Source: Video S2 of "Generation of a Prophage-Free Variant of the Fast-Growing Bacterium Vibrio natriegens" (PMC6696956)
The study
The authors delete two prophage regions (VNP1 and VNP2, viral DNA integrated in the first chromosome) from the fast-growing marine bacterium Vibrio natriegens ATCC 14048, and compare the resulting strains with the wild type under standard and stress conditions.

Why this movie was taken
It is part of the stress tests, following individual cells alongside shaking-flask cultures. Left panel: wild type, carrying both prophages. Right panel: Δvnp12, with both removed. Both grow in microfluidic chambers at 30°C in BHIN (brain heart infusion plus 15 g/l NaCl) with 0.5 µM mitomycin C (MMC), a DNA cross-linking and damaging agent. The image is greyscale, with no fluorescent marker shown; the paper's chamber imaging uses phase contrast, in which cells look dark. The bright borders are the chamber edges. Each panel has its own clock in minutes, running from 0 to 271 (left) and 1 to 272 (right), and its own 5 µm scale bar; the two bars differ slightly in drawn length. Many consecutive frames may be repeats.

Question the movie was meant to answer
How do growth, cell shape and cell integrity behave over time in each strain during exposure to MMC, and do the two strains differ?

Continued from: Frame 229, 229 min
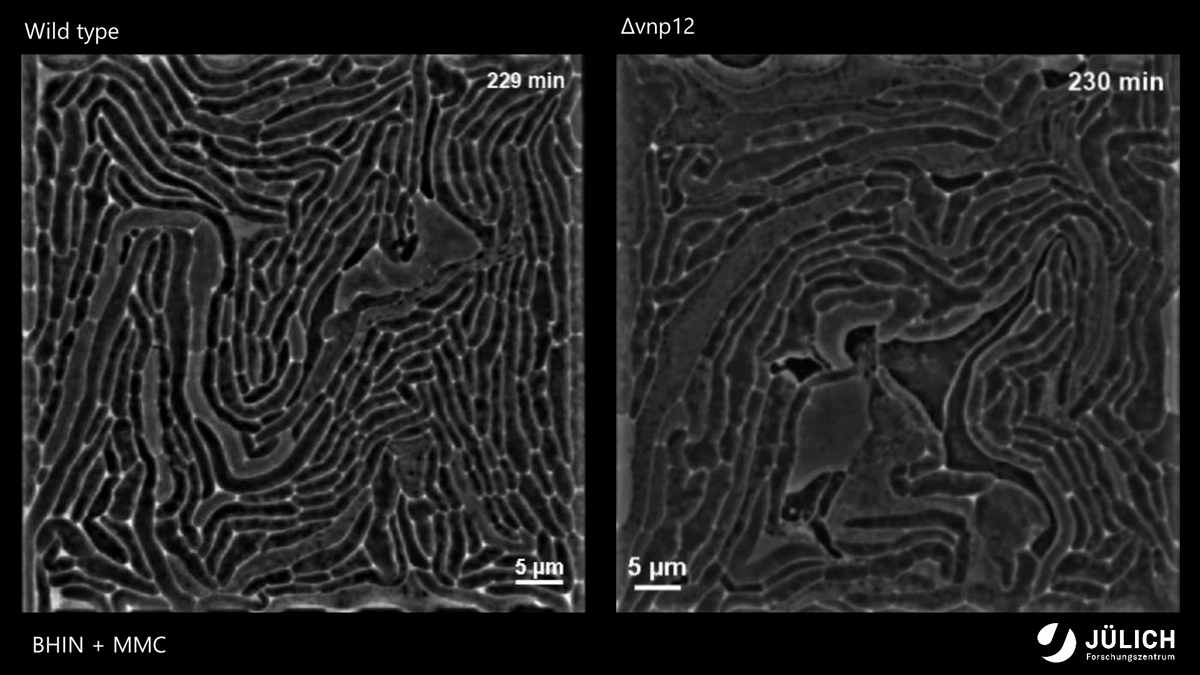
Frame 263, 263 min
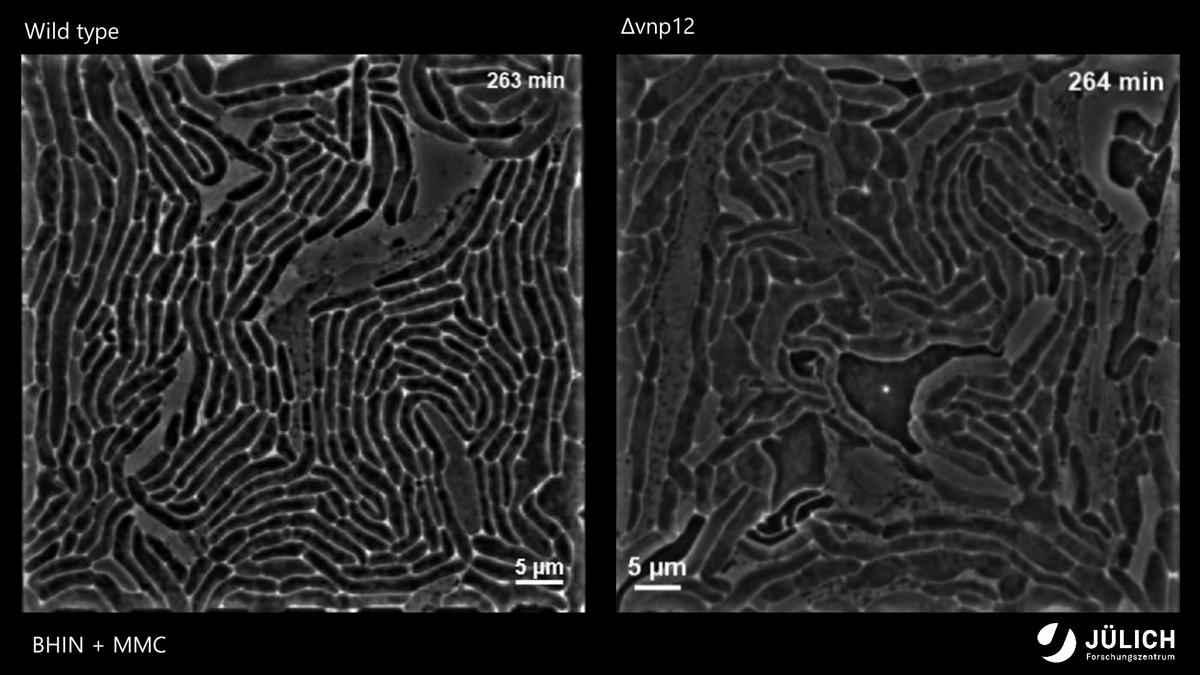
Both populations now look divided between dividing survivors and failing giant cells, with survivors dominating the wild type. Its broad, folded filament is reduced to pale stretches as narrow, regularly septated rods take over the space, suggesting that cells able to repair their DNA have resumed or kept dividing. The pale patch left by the lobed cell merges with a neighbouring granular lane into one branching area with dark granules by 263 min, probably residue from lysed or leaking cells, though no burst is resolved.

Δvnp12 also divides: long curved cells beside its dark triangular area give way to stacks of short rods, so the SOS-like block is escapable in some lineages. Elsewhere, long swollen filaments become pale, granular lanes. A rounded, stalked giant cell at 246 min broadens into a squarish body about 9 µm across by 248 min, drifts toward the chamber edge and is lost from view between 258 and 260 min, by rupture or displacement. In a corner, a grey giant cell half enclosed by a smooth pale area turns very dark, with concave edges and bright spots, between 252 and 254 min. Such sudden collapse probably reflects lost turgor through a failing envelope, without any prophage to cause it.

The pale angular area repeatedly darkens and pales, and the neighbouring triangle changes too, so either could be a fluid-filled pocket between cells rather than a cell.

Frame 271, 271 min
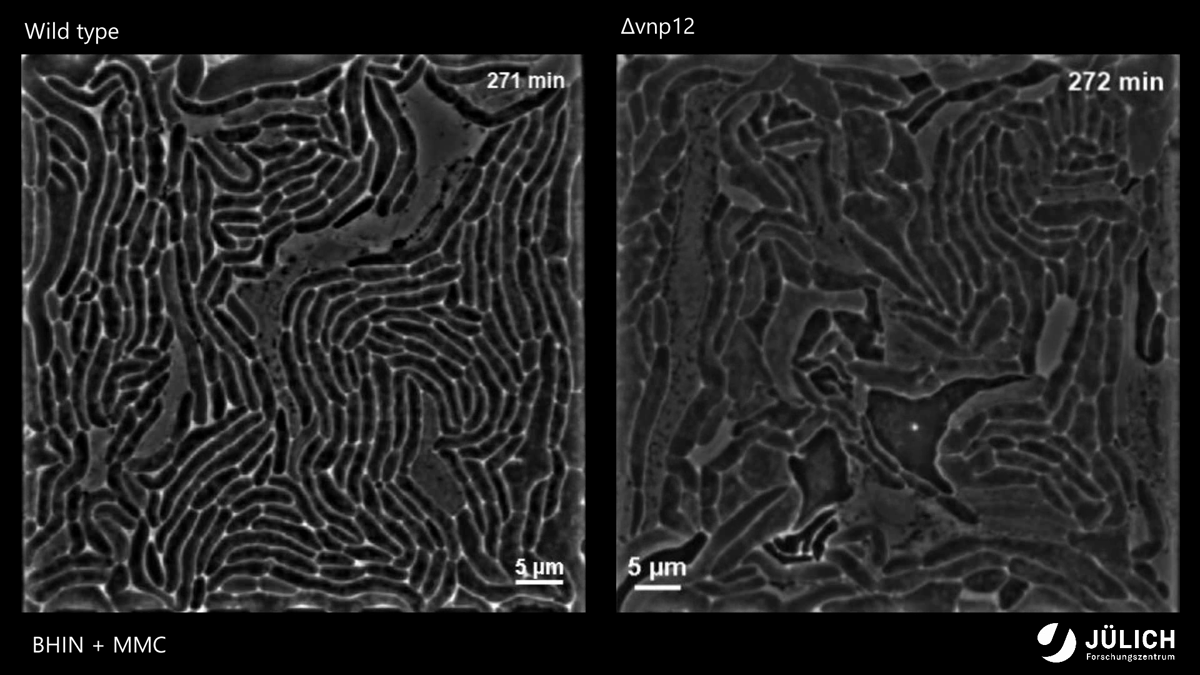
Both populations end the movie still growing around dead or failing cells, so MMC has not halted either one. Wild-type rods close most of a pale pocket in the upper colony and fold more tightly elsewhere. Most are narrow and dark, while a broad grey cell in the lower colony fades to a mottled patch, probably through leakage.

In Δvnp12, stacks of short rods replace a pale lane and dark, ragged body in one corner by 266 min, through growth or displacement. Between 270 and 272 min, grey cells beside the dark triangle give way to a smooth pale area and a jagged dark remnant. This resembles the earlier sudden collapses and is another candidate for abrupt envelope failure without prophages, though crowding hides the break. A pale rod nearby is carried along without clearly lengthening, as expected of a ghost.

Filamentation is thus shared. Early sudden lysis marks the wild type, consistent with prophage induction, whereas Δvnp12 retains more swollen cells that fail later. One chamber per strain cannot establish which survives better.

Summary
*Vibrio natriegens* keeps building envelope while DNA damage increasingly uncouples elongation from division. Until about 100 min both strains double every 20–25 min, so MMC and the prophages cost little visibly at first. From about 101–125 min some cells become filaments while neighbours divide, yet cell area still doubles about every 20 min in both. In other bacteria, stalled forks activate RecA and the SOS response, which blocks septation; a similar checkpoint probably acts here, and it does not need VNP1 or VNP2. Wild-type filaments start vanishing abruptly at 129 min; one balloons at 145 min and is gone by 147 min, and interior filaments are lost at 163–167 min. Sudden failure of growing cells fits prophage lysis, though no virus is seen. Over the same period Δvnp12 filaments lengthen, widen and become misshapen without clear bursting, although one short cell pales from about 164 min. After both chambers fill, by about 195 min, pale or ragged cells appear in both, and from about 210 min some Δvnp12 cells collapse abruptly. By 271 min narrow, dividing rods dominate the wild type, while Δvnp12 combines short rods with many swollen or failing cells.

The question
The movie answers this partly. Both strains grow fast and filament under MMC (125–139 min), so growth and division arrest are broadly shared. Integrity differs in timing and manner: abrupt wild-type losses are best shown at 127–129, 143–147 and 161–167 min, while Δvnp12 shows only slow paling then. This agrees with other work in which MMC-treated wild-type cultures of this species turned mucous and lysed after 3–4 h while a prophage-free strain kept growing (PMC10476420). Shape differs later: at 179 min about 20% of Δvnp12 cell length is wider than 1.6 µm, against about 7% in wild type. Δvnp12 also loses integrity, with sudden collapses at about 210, 224 and 254 min, so removing the prophages does not prevent death. The study's other movies supply controls. Untreated wild type (Video S1) fills its chamber with short rods by about 170 min, so widespread filamentation belongs to MMC, although Video S3 shows a few long cells without the drug. Lobed, angular cells appear in untreated wild type too, so that defect alone cannot be blamed on MMC. One chamber per strain, unequal founders, crowding and cells lost at edges prevent a survival comparison.

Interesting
Width control fails as well as division, most strikingly in Δvnp12. Prophage lysis may remove damaged wild-type filaments before they swell, leaving room for survivors; this is a guess. Video S4 offers a partial test: with only VNP1 left, a few cells express its reporter from about 120 min, whereas with only VNP2 left many cells become giant and reporter signal appears only after about 190–210 min. VNP1 could therefore drive the early lysis here. Replicate chambers and a VNP1 lysis-gene mutant would test it.

Cells seem to fail in three ways: sudden disappearance (wild type), slow paling with the outline kept (both), and collapse into a dark, ragged body (Δvnp12). The first resembles *Pseudomonas aeruginosa*, where a prophage endolysin makes often over-long rods round up and explode (PMC4834629). After a switch to water (Video S3), MMC-treated wild type almost vanishes while most MMC-treated Δvnp12 cells remain, so carrying prophages probably weakens the envelope before it breaks. Propidium iodide and cytoplasmic GFP could separate leakage from wall failure.

Dividing rods persist beside filaments and lysing cells, and short rods pinch from filament ends. This could reflect uneven damage, successful repair or lysogen immunity; the coexistence is clear, the cause is not. Lineage tracking with SOS and chromosome reporters, then MMC re-exposure of survivors, could distinguish chance repair from inherited resistance.

